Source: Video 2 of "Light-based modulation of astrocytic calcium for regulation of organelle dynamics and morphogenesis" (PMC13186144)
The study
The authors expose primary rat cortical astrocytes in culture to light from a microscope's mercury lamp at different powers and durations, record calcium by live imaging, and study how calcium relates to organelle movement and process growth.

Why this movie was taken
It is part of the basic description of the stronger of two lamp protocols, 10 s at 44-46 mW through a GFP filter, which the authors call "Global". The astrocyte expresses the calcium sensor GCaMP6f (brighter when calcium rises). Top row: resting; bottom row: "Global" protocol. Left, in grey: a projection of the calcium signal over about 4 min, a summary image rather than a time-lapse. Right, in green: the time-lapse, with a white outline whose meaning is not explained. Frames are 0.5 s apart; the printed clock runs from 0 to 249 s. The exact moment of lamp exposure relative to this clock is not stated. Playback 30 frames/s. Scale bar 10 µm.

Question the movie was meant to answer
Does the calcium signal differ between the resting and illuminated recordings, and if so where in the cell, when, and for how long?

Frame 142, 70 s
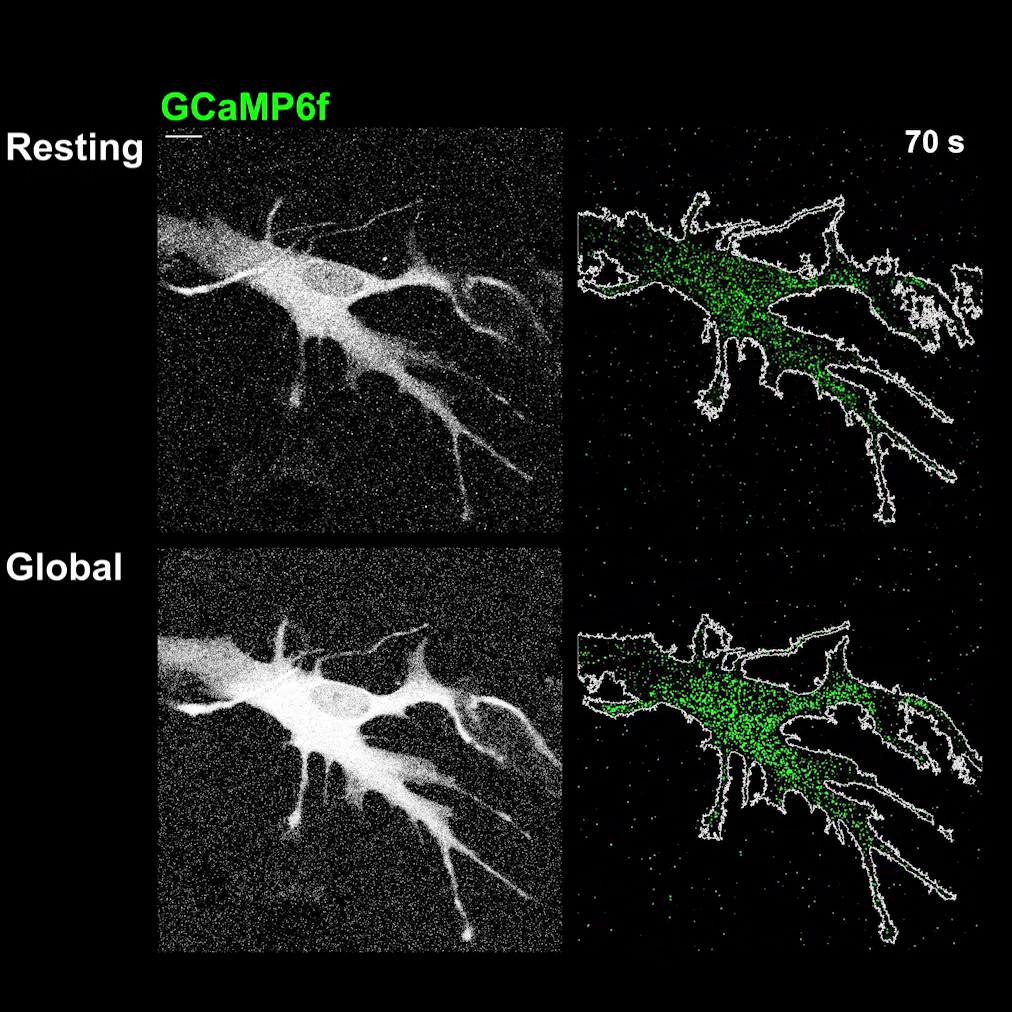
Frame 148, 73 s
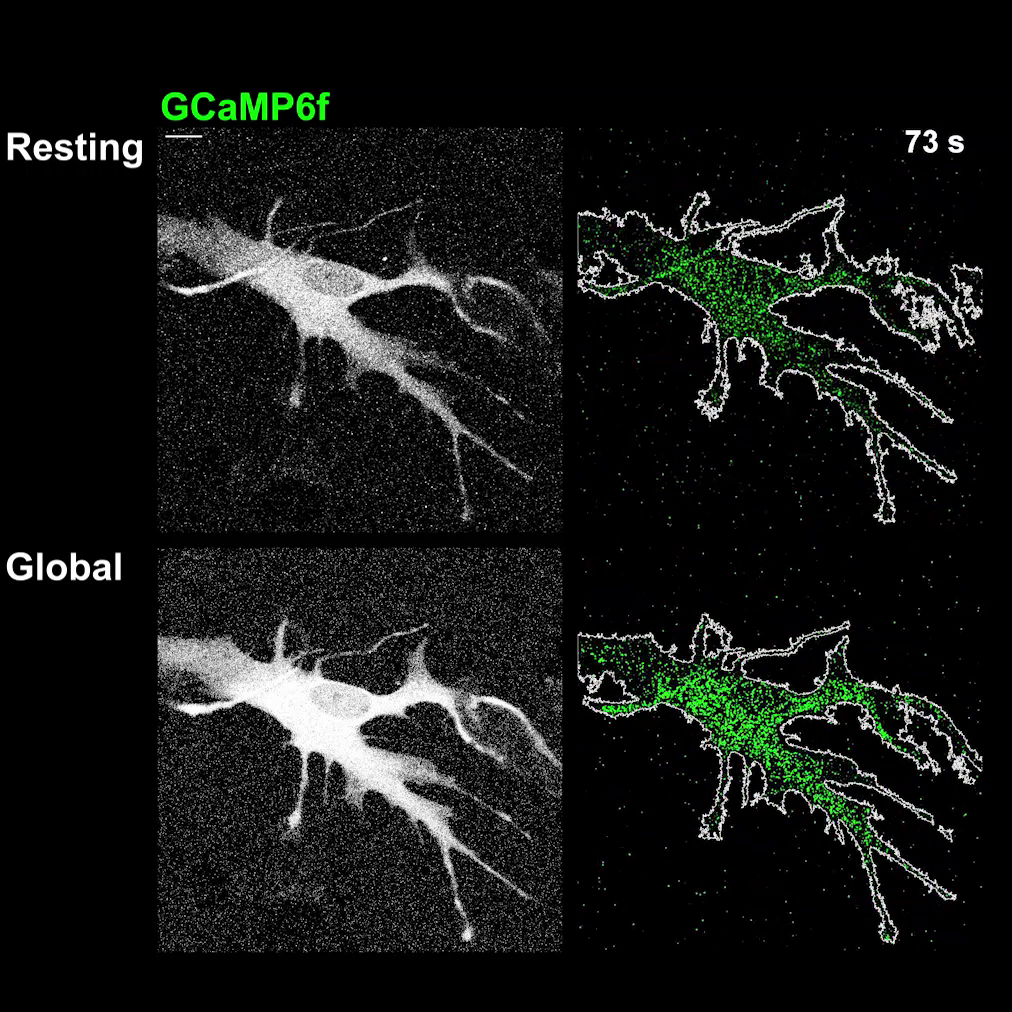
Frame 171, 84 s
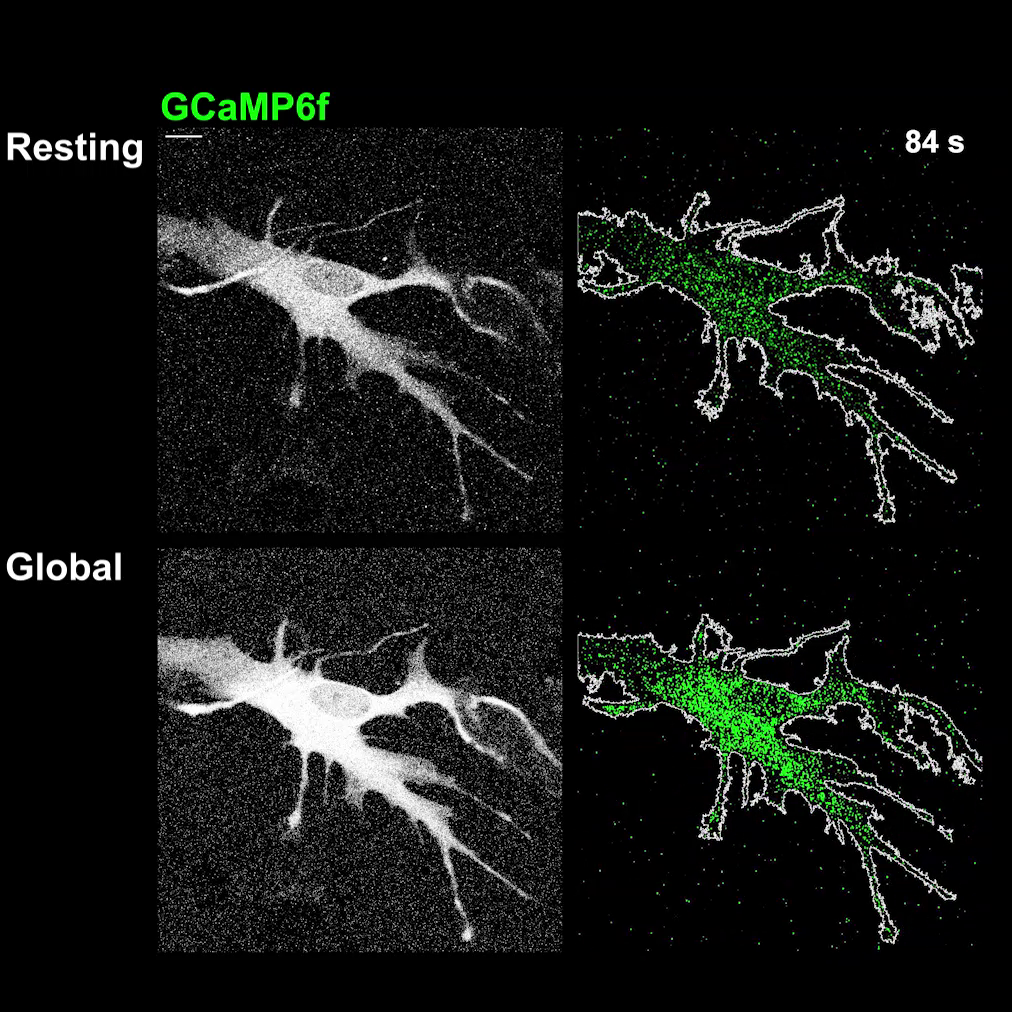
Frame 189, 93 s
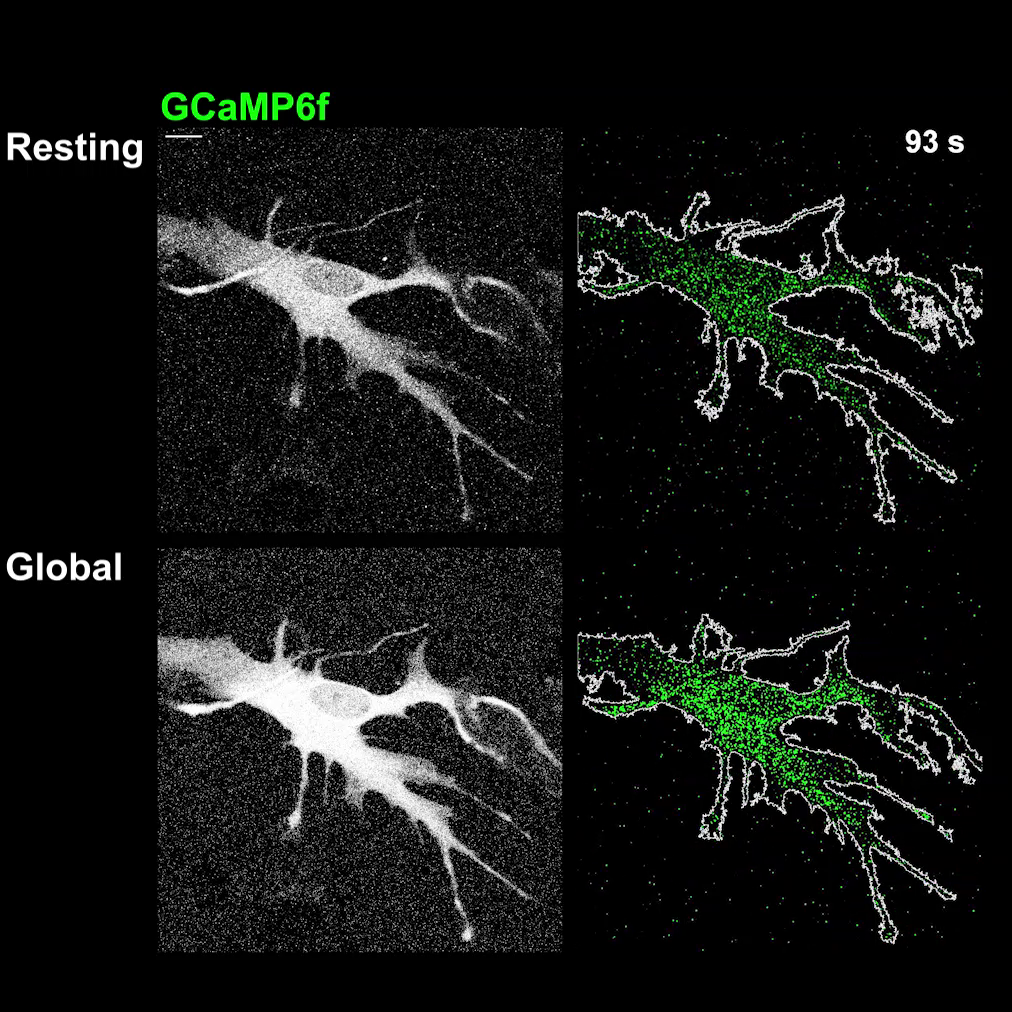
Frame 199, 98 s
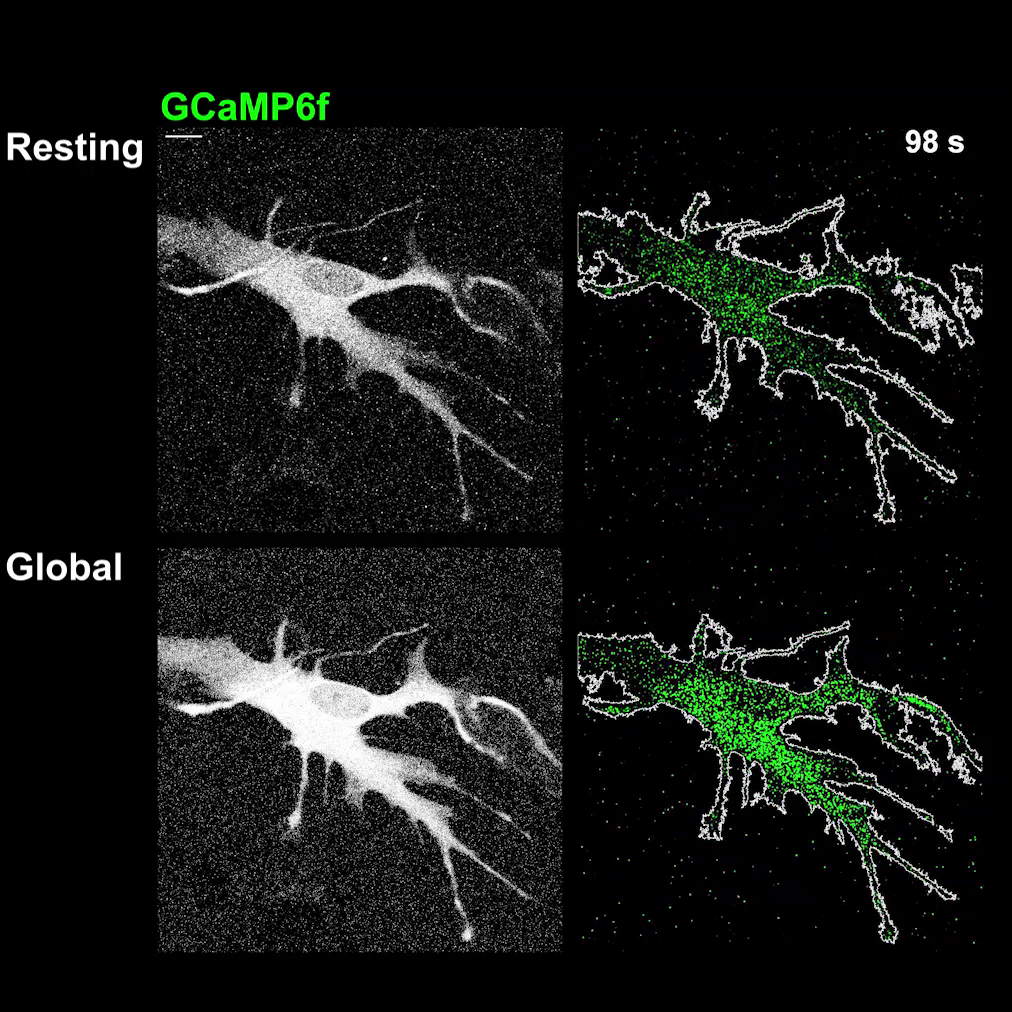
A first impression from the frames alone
A site that fires at rest fails to reach the soma at rest, but comparable rises from it invade the soma after light. At rest the lower-arm fork brightens at about 41, 63, 207 and 247 s. At least the 63 and 247 s rises move a short way inward, and the soma stays low. In the Global recording a rise beginning around the same fork at about 43.5 s travels inward and reaches the lower and central soma by 46 s. Inward rises along this arm recur near 3-6, 141-144 and 154-156 s. This fits light changing whether a local event propagates (IP3 receptors nearer threshold, higher background calcium) as well as starting new events. The mechanism is inferred. The two rows appear to be the same cell, so each site can serve as its own control.

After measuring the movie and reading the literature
Strong light may carry calcium bursts further inward
In one astrocyte, resting calcium bursts in a long arm died before the cell body (0 of 4 got through); after strong light only 3 of 16 bursts at the same fork ran continuously to the edge of the cell body, so most cell-body bursts are not explained by that site.

An astrocyte's arms can fire calcium bursts that stay local or invade the cell body. The first reader proposed that one fork fails to reach the soma at rest and succeeds after strong light.

First, what went against it. In this single cell, 0 of 4 resting fork events and only 3 of 16 after light run continuously to the edge of the soma; that difference is not significant (p=0.49). Soma rises follow fork events only slightly more often than shifted times predict (44% vs 27%, p=0.11), and about 60-70% have no fork event before them. The headline 44 s event fades where resting events fade; a second rise starts nearer the soma 1.5 s later. The 154 s rise starts inside the fork and the 58 s event runs outward. Fork amplitudes cannot be compared safely because the Global row is more saturated.

What holds: at rest all four events stop about 20 µm inside the fork (one is cut off by the file end) while the soma stays silent; after light the same measure finds 22 soma peaks. The 3.5 s event is a genuine inward front, and there is a weak average lead of fork over soma.

Reach is better tested in Video 5. There, one resting double burst reaches bin 7, while six of six Global events, some smaller, reach bins 11-23 over a similar display baseline. Three of the longer ones show saturation close to that of the resting event. None reaches the end of the path at the soma. This is one cell with effectively one resting burst. Video 1, with weaker light, shows no continuous front to the soma; Videos 4 and 6 could not test the point.

So light seems to make the soma active in its own right and may lengthen the reach of arm events. The cause is untested: IP3 receptors are required for lamp events, but nothing here shows that they set the reach. The arm doubles in width where events stop, a correlation in one arm.

The paper says, citing this movie, that global events are not propagation of local signals. My counts mostly agree, with a few exceptions. Figs. 1-3 and S1-S3 plot no calcium reach. Conditional arm-to-soma propagation is known in vivo. What is left is a small, light-driven case. Next: unsaturated kymographs in many cells with mock exposure.

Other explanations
1. Soma rises wholly independent of the fork; inward sequences are chance overlap (about 25%). For: p=0.11-0.33, 3/16 vs 0/4, gap at 44-45.4 s, outward 57.9 s event. Against: continuous 3.5 s front, weak fork lead, Video 5 reach.
2. Larger starting amplitude alone (about 15%, can overlap with others). For: more saturated fork pixels in Global (31-36% vs 14%); mid-arm rises often larger. Against: in Video 5 a small Global event (46) reaches bin 11 and an 82-level one bin 22, while 112 at rest reaches bin 7.
3. Raised background calcium in the path. Possible in Video 2 (proximal baseline 51 vs 21 early). Not needed in Video 5, where display baselines match, though GCaMP6f is insensitive at low calcium.
4. Geometry. The arm about doubles in width at bins 30-32 in both rows; 4 of 4 rest events stop at bins 26-28, and the fading 43.9 and 49.4 s Global events at about 27-30. One arm, correlation only. In Video 1 resting and Local events also stop part-way, but I did not measure width there.
5. Display gain or bleaching: unlikely to explain the silent resting soma.
6. Exposure history: Fig. S1 Cell #4 looks like this same cell under a Local heading, so an earlier Local exposure is possible.

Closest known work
Nearest: PMC11089000 (opened, passages; Rupprecht 2024). In mouse hippocampus some astrocyte events start in distal processes and fade before the soma, others propagate in, conditional on arousal, prior calcium and noradrenaline. Same: conditional inward propagation. What is left as new: a lamp exposure as the condition, in single cultured cells recorded before and after, and the stopping point at an arm widening.
PMC11649242 (opened, passages; Lines 2024). Soma surge when over about 23% of the arbor is active; inward before, outward after; IP3R2-dependent. Explains multifocal recruitment and outward spread; in vivo, sensory-evoked.
PMC10278990 and PMC6284150 (search openings only): process-to-soma spread in locomotion; compartment model of local and global events.
PMC13186144 (source): as above.

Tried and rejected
One continuous wave for the 43.9 s event: gap in the kymograph. Fork as trigger of most soma rises: not supported. 3/16 vs 0/4 pass rate: not significant. Amplitude matching in Video 2: not trustworthy, saturation differs. Automatic front tracking for Global reach: hops to unrelated rises and its printout was cut off. Video 4 match: no resting arm event. Video 1: no continuous front to the soma.

